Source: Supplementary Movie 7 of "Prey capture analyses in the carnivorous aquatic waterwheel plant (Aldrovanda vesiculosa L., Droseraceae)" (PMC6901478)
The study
The authors put single cut-off snap-traps of an Australian ecotype of the plant in small water-filled cuvettes with live water fleas, Daphnia longicephala (three to six days old), and film encounters with a high-speed camera on a horizontal stereomicroscope.

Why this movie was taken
It is one of 14 recorded prey capture attempts. Single transmitted-light-like greyscale view, no stain or reporter. The trap has two convex lobes joined by a midrib, each with a central three-layered region, an outer one-layered region, an enclosure boundary between them and an infolded toothed rim. Foliar bristles stand beside the trap. Trigger hairs lie inside, near the midrib. The flea has a head with second antennae and a compound eye, and a tail spine. Recorded at 1,000 frames per second (1 ms per frame if none were dropped), played at 20; no printed clock. Scale bar 1 mm.

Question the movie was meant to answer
How do the animal and the trap move during an encounter, and what is the outcome?

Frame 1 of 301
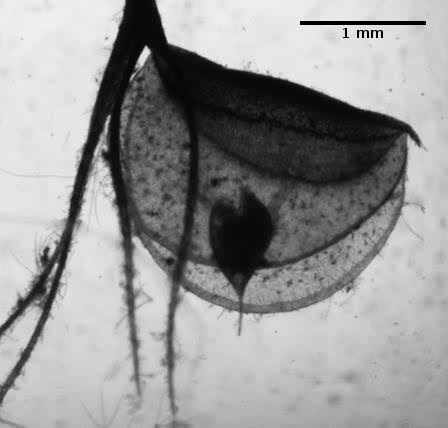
The waterwheel plant's snap-trap stands open and apparently unfired, with a water flea at its mouth. Two thin lobes hang from the midrib, and their free rims are separated along the distal margin. The opaque tissue next to the midrib is the three-layered central region, bordered by the curved enclosure boundary; beyond it the one-layered region transmits more light, and its dark specks are probably glands and other small hairs. Bristles flank the trap on its stalk side.

In earlier work on Aldrovanda, a prey animal deflecting the trigger hairs near the midrib sets off action potentials. Motor cells beside the midrib then change turgor, the midrib bends, and this small deformation is amplified into lobe closure within tens to about a hundred milliseconds. Slower narrowing, sealing and digestion follow. The trigger hairs cannot be resolved here.

The flea's head points toward the midrib and its tail spine extends past the outer rim, so it is oriented as if entering. A faint, blurred projection beside its head is probably a second antenna, its swimming limb. A single side view cannot prove that the flea lies between the lobes rather than in front of them. At 1 ms per frame, about 0.3 s of filming can test whether the flea triggers closure, and whether the lobes outrun its escape.

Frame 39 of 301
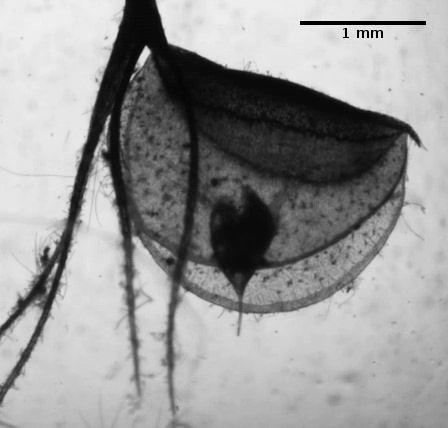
The trap stays unfired through these roughly 38 ms. Its lobe rims keep their projected gap of about 0.36 mm and the free midrib tip does not move measurably, so the motor cells have produced no bending. That does not rule out a stimulus: an action potential would be invisible here, and the trap could still be in the delay before movement.

The flea is almost motionless rather than swimming or coasting. Its trunk shifts by only a few thousandths of a millimetre, the notch at its head opens a little and the spine tip sways by about 0.01 mm. *Daphnia* is slightly denser than water, so an idle free animal should sink; in a companion recording of this study, a flea outside the trap drifts at about 1 mm per second, which would show here. This flea is therefore probably already resting against a lobe or held by something out of view, though no contact is resolved.

Its second antennae are held spread, and the better-resolved one tilts slowly outward in the second half of the interval without a power stroke. They reach closer to the three-layered region than the body does, so they are the likelier parts to touch a trigger hair first.

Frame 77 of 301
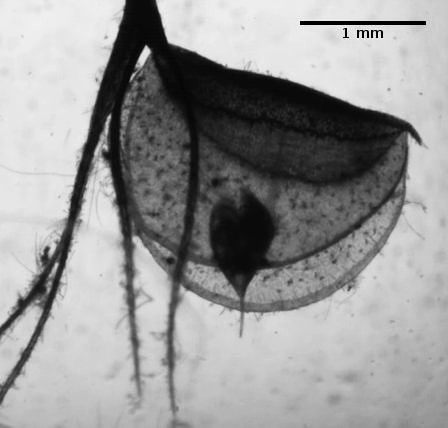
The trap starts to move in this interval, faintly but in the pattern expected of closure. From about frames 55-60 the free tip of the midrib begins to lift away from the lobes, reaching about 0.013 mm by the end, and the two rims come about 0.01 mm closer in projection. The stalk-side part of the midrib stays still, so a distal bend fits better than a shift of the whole trap. Because the movement is so small, a light push from the flea cannot yet be excluded.

The flea has begun to beat its second antennae. Both start moving at about frames 42-45: the one farther from the stalk reverses its slow outward drift and swings up beside the head, and the stalk-side one swings headward after about frame 65. In *Daphnia* the antennae swing forward before a backward power stroke, so this is probably the recovery part of a beat, and it sweeps them through the water nearest the three-layered region. It begins some 10 to 15 ms before the trap's first visible movement, so an antenna touching a trigger hair is a plausible trigger. The order fits, but no contact is visible and an earlier stimulus is equally possible. The body barely moves, while the spine tip slides about 0.02 mm.

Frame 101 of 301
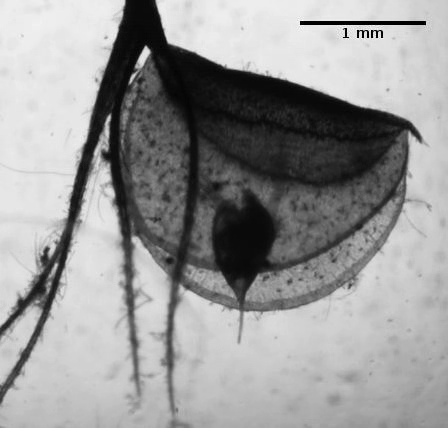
The trap is closing. Its rims converge by another 0.03 to 0.04 mm in projection, mostly over the last 16 ms: the inner-lying rim moves distally while the outer rim retreats toward the midrib. The midrib's free tip has now lifted about 0.03 mm from its starting place, its stalk-side part stays fixed, and the midrib-side tissue halfway along begins to move toward the mouth. A trap that merely rocked would not change shape in this way, so bending of the midrib, driven by motor-cell turgor and amplified by the lobes, is the best reading, although the turgor change itself is invisible.

The flea's second antennae stand close to the head until about frame 93. From about frame 97 the stalk-side one swings outward with its swimming setae fanned, probably the start of a power stroke. A free *Daphnia* should be thrust head-first toward the midrib by such a stroke. Instead its body slips about 0.01 to 0.02 mm toward the mouth and its spine tip moves about 0.05 mm farther out. Water displaced by the converging lobes or contact with the moving inner lobe could push it that way; it is not an escape. This sweep comes after the trap began to move, so it cannot be the trigger; only the earlier antennal movement could be.

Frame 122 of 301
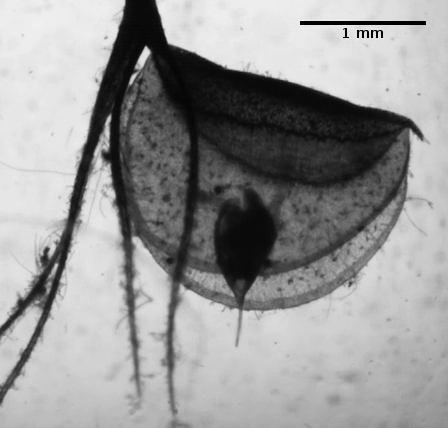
The trap keeps closing, with no pause in the rims. The inner-lying rim moves steadily another 0.02 to 0.03 mm distally and the projected gap falls to about 0.28-0.29 mm. The midrib tip slows briefly near frame 101, then lifts at its fastest, about 1.3 µm per ms near frame 113, and by the end stands nearly 0.05 mm from its starting position. The inner-lying rim also turns from a thin line into a broader band, as expected if its lobe is rotating. Tissue near the middle of the trap moves toward the mouth while the distal tip moves the opposite way, which is the signature of a bending midrib rather than of a trap pushed aside by the flea. Much of the lobes' real travel lies along our line of sight, so the projected narrowing understates it.

The flea beats its antennae during this movement. The stalk-side one sweeps from beside the head out to the side by about frame 112, then starts back headward; its partner swings in close to the head and tilts outward again at the end. The outward sweep, probably a power stroke that stops partway, gains the animal nothing: the spine tip is carried about 0.03 mm farther out by frame 110 and then stays there. The beat may have been stopped by a lobe, or simply completed within the confined space.

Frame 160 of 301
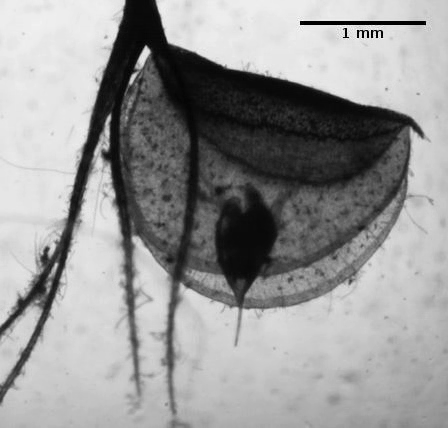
The trap completes its fast movement. In the first 20 ms or so the midrib tip lifts nearly another 0.02 mm, the outer rim retreats and the projected gap narrows by a further 0.02 mm or so. From about frame 145 the tip almost stops, with only a slow creep afterwards. The rims end about 0.26-0.27 mm apart, compared with about 0.36 mm when the trap was open, and show no rebound. A movement that decelerates smoothly and then holds fits motor-driven closure better than an elastic push, which should spring back.

The rims still look separate, but that does not mean the mouth is wide open. In another side view from the same study, a trap that has plainly snapped also keeps a crescent between its rims, because the lobes are seen obliquely. How far this mouth has really shut cannot be read from one view.

The flea stops beating. Its better-resolved antenna finishes tilting outward in about the first 6 ms, the stalk-side one returns headward by about frame 133, and both then stay still near the three-layered region. The body shifts by less than 0.01 mm and the spine stays outside the outer rim. The animal neither drives deeper nor backs out.

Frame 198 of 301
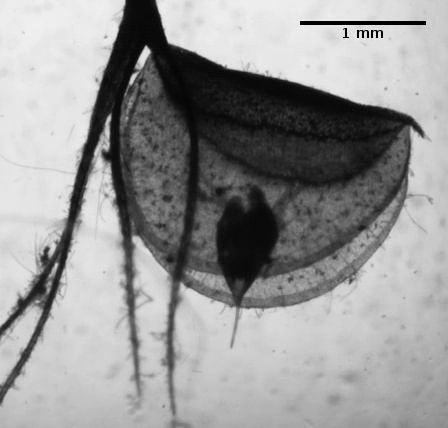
The trap holds its new, narrower posture and only creeps: over these 38 ms the projected gap shrinks by another 0.01 mm at most and the midrib tip lifts about 0.006 mm, mostly before frame 185. Fast closure is over, and the bent midrib is not relaxing. In other work, rapid *Aldrovanda* closure within 20 to 50 ms is followed by a separate trap narrowing [PMC7671111]; a creep this small could be its very beginning or just settling, and this stretch is too short to tell.

The flea pivots slowly, mostly in the last 15 to 18 ms. Its tail spine swings about 0.03 to 0.04 mm toward the stalk while its head tilts the other way. The second antennae stay spread and tilt with the body, so this is not a swimming stroke. The trunk as a whole stays in place, so the animal is probably turning about a point of support, perhaps where a lobe touches it, rather than sinking freely. The better-resolved antenna still points toward the three-layered region; any further contact with a trigger hair cannot be seen.

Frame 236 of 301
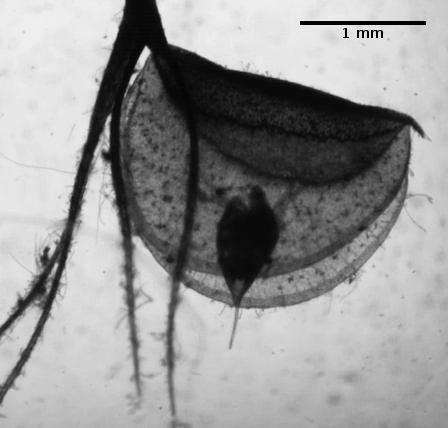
The trap keeps its narrowed posture for another 38 ms, with the midrib tip still and the rims closer by only about 0.005 mm. More than 90 ms after the fast movement ended there is no sign of reopening, which further favours a completed closing movement over a passing push. It also means the trap has not yet begun any obvious sealing on this timescale.

The flea makes no swimming stroke. Its trunk stays in place while the head outline on the stalk side slopes away slightly and the notch widens, probably a slow roll about its long axis or a small postural change. Its antennae are held out almost unchanged, and the spine tip moves only 0.01 to 0.02 mm. Water drag would have stopped any coasting long ago, and an unsupported flea would be expected to sink visibly in this time, so something is probably holding it up. Contact with the lobes is the likeliest support, but none is resolved.

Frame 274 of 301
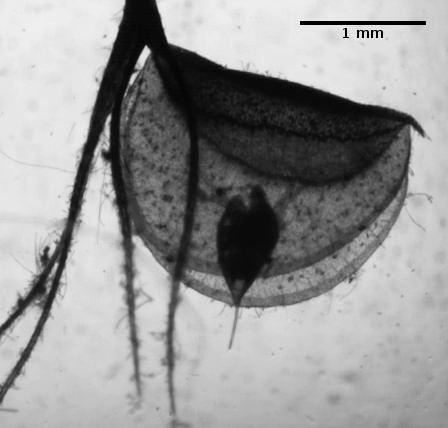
The trap stays narrowed and its midrib stays bent, with a last slow creep: the tip lifts a further 0.006 mm or so and the rims come about 0.004 mm closer in these 38 ms. That is too slow to be part of the snap and too small to be called sealing. It may be residual turgor change in the motor cells or passive settling of the cut trap.

The flea is nearly stationary. Its second antennae stay spread without a stroke, its tail spine holds position, and the notch at its head narrows only slightly. An idle, unsupported *Daphnia* should sink by several hundredths of a millimetre in this time, as a flea outside the trap does in a companion recording, whereas this one's trunk moves by less than 0.005 mm. It is therefore probably supported. Because it was just as still before the trap moved, stillness alone does not prove that the lobes now grip it; it may have been resting on a lobe from the start.

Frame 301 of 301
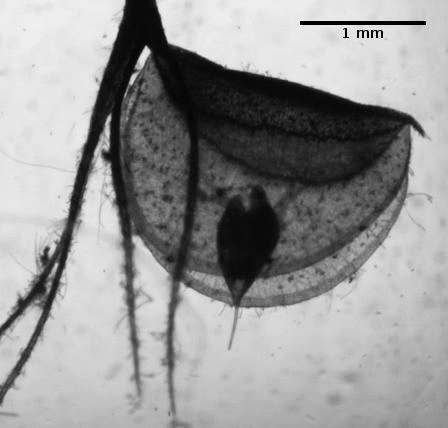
The trap and flea hold their positions for the last 27 ms. The rims, midrib tip and enclosure boundary show no measurable movement, and the flea makes no antennal stroke; its spine tip shifts by less than 0.01 mm.

The trap therefore ends in the posture its closing movement left it in. The midrib tip stands almost 0.08 mm from where it began, with the stalk-side midrib unmoved, and the projected gap has fallen from about 0.36 to 0.25 mm without any rebound. The lobes close largely along our line of sight, so the remaining gap between the rims does not show how open the mouth really is.

The flea lies across the mouth with its spine still outside the outer rim. It made no escape stroke after the fast movement stopped, which fits capture or clamping between the lobes; in other work larger prey can be clamped between *Aldrovanda* lobes [PMC7671111]. Secure enclosure and later sealing are not shown, and one view cannot prove its depth.

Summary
In other work on *Aldrovanda*, prey deflecting trigger hairs set off motor-cell turgor changes beside the midrib; the midrib bends and the coupled lobes close [PMC4902084].

Here the trap is still for about 55 ms while the flea rests, nearly motionless, across its mouth. The flea begins beating its second antennae at about frames 42-45, and some 10 to 15 ms later the midrib tip starts to lift. The trap then closes, mostly between frames 70 and 145. The projected gap narrows from about 0.36 mm to 0.26-0.27 mm by frame 160 and 0.25 mm at the end. The distal midrib shifts by almost 0.08 mm while its stalk-side part stays fixed, tissue halfway along moves the other way, and the inner-lying rim turns from a thin line into a broader band, as expected if its lobe rotated. Motor-driven closure explains this better than rocking or a passive push, and nothing springs back. Afterwards the trap only creeps, and the flea pivots slightly and falls still.

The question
The movie answers much of it. Frames 1 and 39 show the open trap with the flea between or in front of its lobes. Frames 77, 101 and 122 catch closure starting and running, and frame 160 the narrowed trap. During closure the flea beats its antennae, but its body slips about 0.02 mm toward the mouth instead of being thrust inward. Its spine tip ends about 0.1 mm farther out, and it makes no further stroke after about frame 133.

The likeliest outcome is capture. The study's own list calls Movie 7 a successful capture, if the numbering is right. The frames alone show closure and no escape, not secure enclosure: the lobes move largely along our line of sight, and neither trigger contact nor the flea's depth is visible. Later narrowing falls outside this recording.

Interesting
The closure is slow and small. It takes about 85 ms for the middle 80% of the midrib movement, against about 20 ms in two companion side views (one with a flea captured, one with the flea gone), where the midrib tip moves about 0.22 mm. The flea could be obstructing the lobes, the trap could have been partly closed already or weakly excitable, or the view could hide part of the travel. I am confident of the difference, not of its cause. Two-angle filming of the same trap, electrically stimulated with and without a flea, would separate these.

The flea's first antennal movement precedes the trap's by only 10 to 15 ms. It may have deflected a trigger hair, or an earlier touch may have done so and the order be coincidence. The order is clear, the cause a guess. Recording action potentials alongside high-speed views of the trigger hairs would test it.

The flea is still for about 170 ms after its last stroke, but it was equally still before the trap moved. Lobes may be pinning it, or it may simply be resting on one. Orthogonal views, compared with fleas resting in traps that do not fire, would tell. Its spine also crosses the outer rim and might hinder sealing; filming for hours, with spine-trimmed fleas and dye leakage, would test that.

